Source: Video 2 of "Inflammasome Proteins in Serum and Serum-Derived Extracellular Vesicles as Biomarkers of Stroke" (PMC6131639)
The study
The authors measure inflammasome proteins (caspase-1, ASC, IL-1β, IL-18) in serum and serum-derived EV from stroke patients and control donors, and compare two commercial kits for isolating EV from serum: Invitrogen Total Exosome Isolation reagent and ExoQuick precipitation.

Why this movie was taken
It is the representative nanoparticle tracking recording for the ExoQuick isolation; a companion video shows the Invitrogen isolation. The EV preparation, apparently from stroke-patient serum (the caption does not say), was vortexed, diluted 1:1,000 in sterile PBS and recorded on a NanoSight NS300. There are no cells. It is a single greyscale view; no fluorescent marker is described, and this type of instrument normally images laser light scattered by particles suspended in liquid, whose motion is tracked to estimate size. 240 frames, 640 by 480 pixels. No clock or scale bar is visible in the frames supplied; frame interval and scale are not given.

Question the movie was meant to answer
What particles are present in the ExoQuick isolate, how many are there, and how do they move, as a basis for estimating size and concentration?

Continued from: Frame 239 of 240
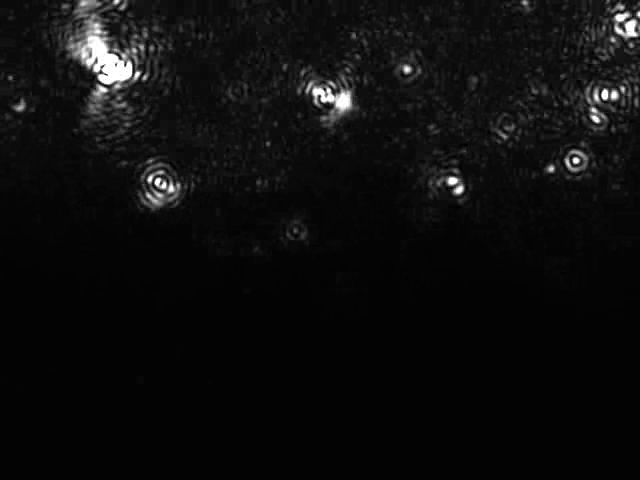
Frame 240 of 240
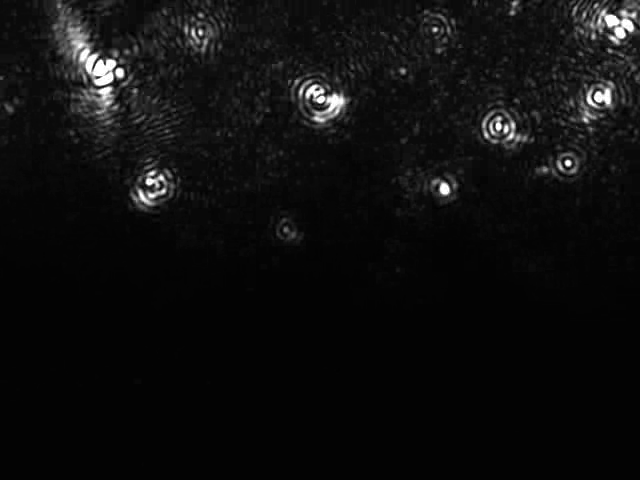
The flow moves the isolate about 1–1.7% of the field further in this last frame, too short a step to test shear again. Its main lesson is how fast scattering changes. Two ringed scatterers appear near the top, too far from the upstream edge to have drifted in, so they were probably present but dim. A barely visible ring upstream becomes bright on its path, while a compact neighbour fades. Rotation, depth or interference could do this; vesicles forming or dissolving need not be invoked.

Two double-looking scatterers upstream each become mainly one bright spot, and the large body's core divides into lobes, again as expected for turning aggregates rather than fusion or breakup. The ringed particle beneath returns to speckle as fringes reach it, so the clean rings I noted last time were transient. A fixed speck in the dark half is an unchanging remnant where a drifting particle was drawn a few frames earlier, so it is compression residue and not a particle to count. A single-frame count would therefore miss particles, and size still depends on tracks that survive this flicker.

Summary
The ExoQuick isolate is a cell-free suspension in which vesicles shed by cells into blood may travel with lipoproteins, protein complexes and polymer-induced clumps. Liquid flow, rather than free diffusion, dominates particle motion: nearly everything moves leftward, from the first interval (frames 1–9) to the end, at about 1.5% of the field per frame. The pace pulses by roughly a tenth about every five frames, probably from a stepping pump, though uneven frame timing is possible. Most tracked particles move at 1.3–1.7% of the field per frame, and this spread is as wide early as late. Some broad-ringed particles lag (frames 9–39, 58–81, 139–149 and 209–239), probably in slower layers at other depths.

Very large scatterers keep arriving: two at frame 1, others by about frames 39, 91, 110, 147 and 189. Their swinging lobes suggest tumbling aggregates, co-precipitate or debris. Smaller particles drift among them and repeatedly dim, change pattern and reappear, as around frames 51–63, 86–105 and 229–240. Rotation, depth changes and interference can explain this; none of it requires vesicles to form, fuse or break. Few particles are detected in the lower field, probably because illumination or focus is poor there; the companion movie of the Invitrogen isolate is dark in the same place.

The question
The movie answers partly. The isolate is optically heterogeneous, with compact or ringed scatterers, possible pairs or clusters, and saturated bodies (frames 1, 70, 139), but scatter cannot say which are vesicles; in other work too, conventional tracking does not separate EV from large lipoproteins (PMC10366660). Roughly half a dozen compact particles stand out at frame 1, few at frame 97 and about a dozen at frame 240. These are visible counts, not concentrations, because glare, flicker and uneven detection hide particles and the sampled volume is unknown. Motion is clearly directed flow with layer-dependent speed throughout. Size would require the residual diffusion after local drift removal, plus scale, frame interval, temperature and viscosity; that jitter could not be measured reliably, because the changing scatter patterns add false movement.

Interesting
1. Coarse bodies recur despite vortexing and 1:1,000 dilution. The companion Invitrogen movie shows similar saturated, lobed bodies, so they need not be peculiar to ExoQuick. They could be polymer-driven clumps, lipoprotein or antibody co-precipitate, or debris; ApoB and ApoE are known to come down with the related ExoQuick Plus (PMC6978318). ASC specks released by dying cells can be micron-sized (PMC9174887), so a few are conceivable, but that is a guess. I am fairly sure they are not lone small vesicles, and unsure of their composition. Test with reagent-only blanks, ASC and ApoB labelling, detergent treatment and electron microscopy.

2. Some scatterers travel in pairs. One pair (frames 58–81) keeps its spacing within about a fifth while both members lag most neighbours, so it could be tethered vesicles, one extended aggregate, or two particles in one slow layer. Another (frames 77–103) changes its separation almost twofold, so it is more likely two independent neighbours. Confidence in tethering is low. Test with stopped flow, two-colour membrane and tetraspanin labelling, and dilution.

3. Flicker differs between neighbours, so some particles may be irregular or carry attached protein. Rotation is plausible, but depth and interference compete. Compare monodisperse beads, column-purified vesicles and this isolate under the same settings, with fluorescence imaging to remove coherent interference.

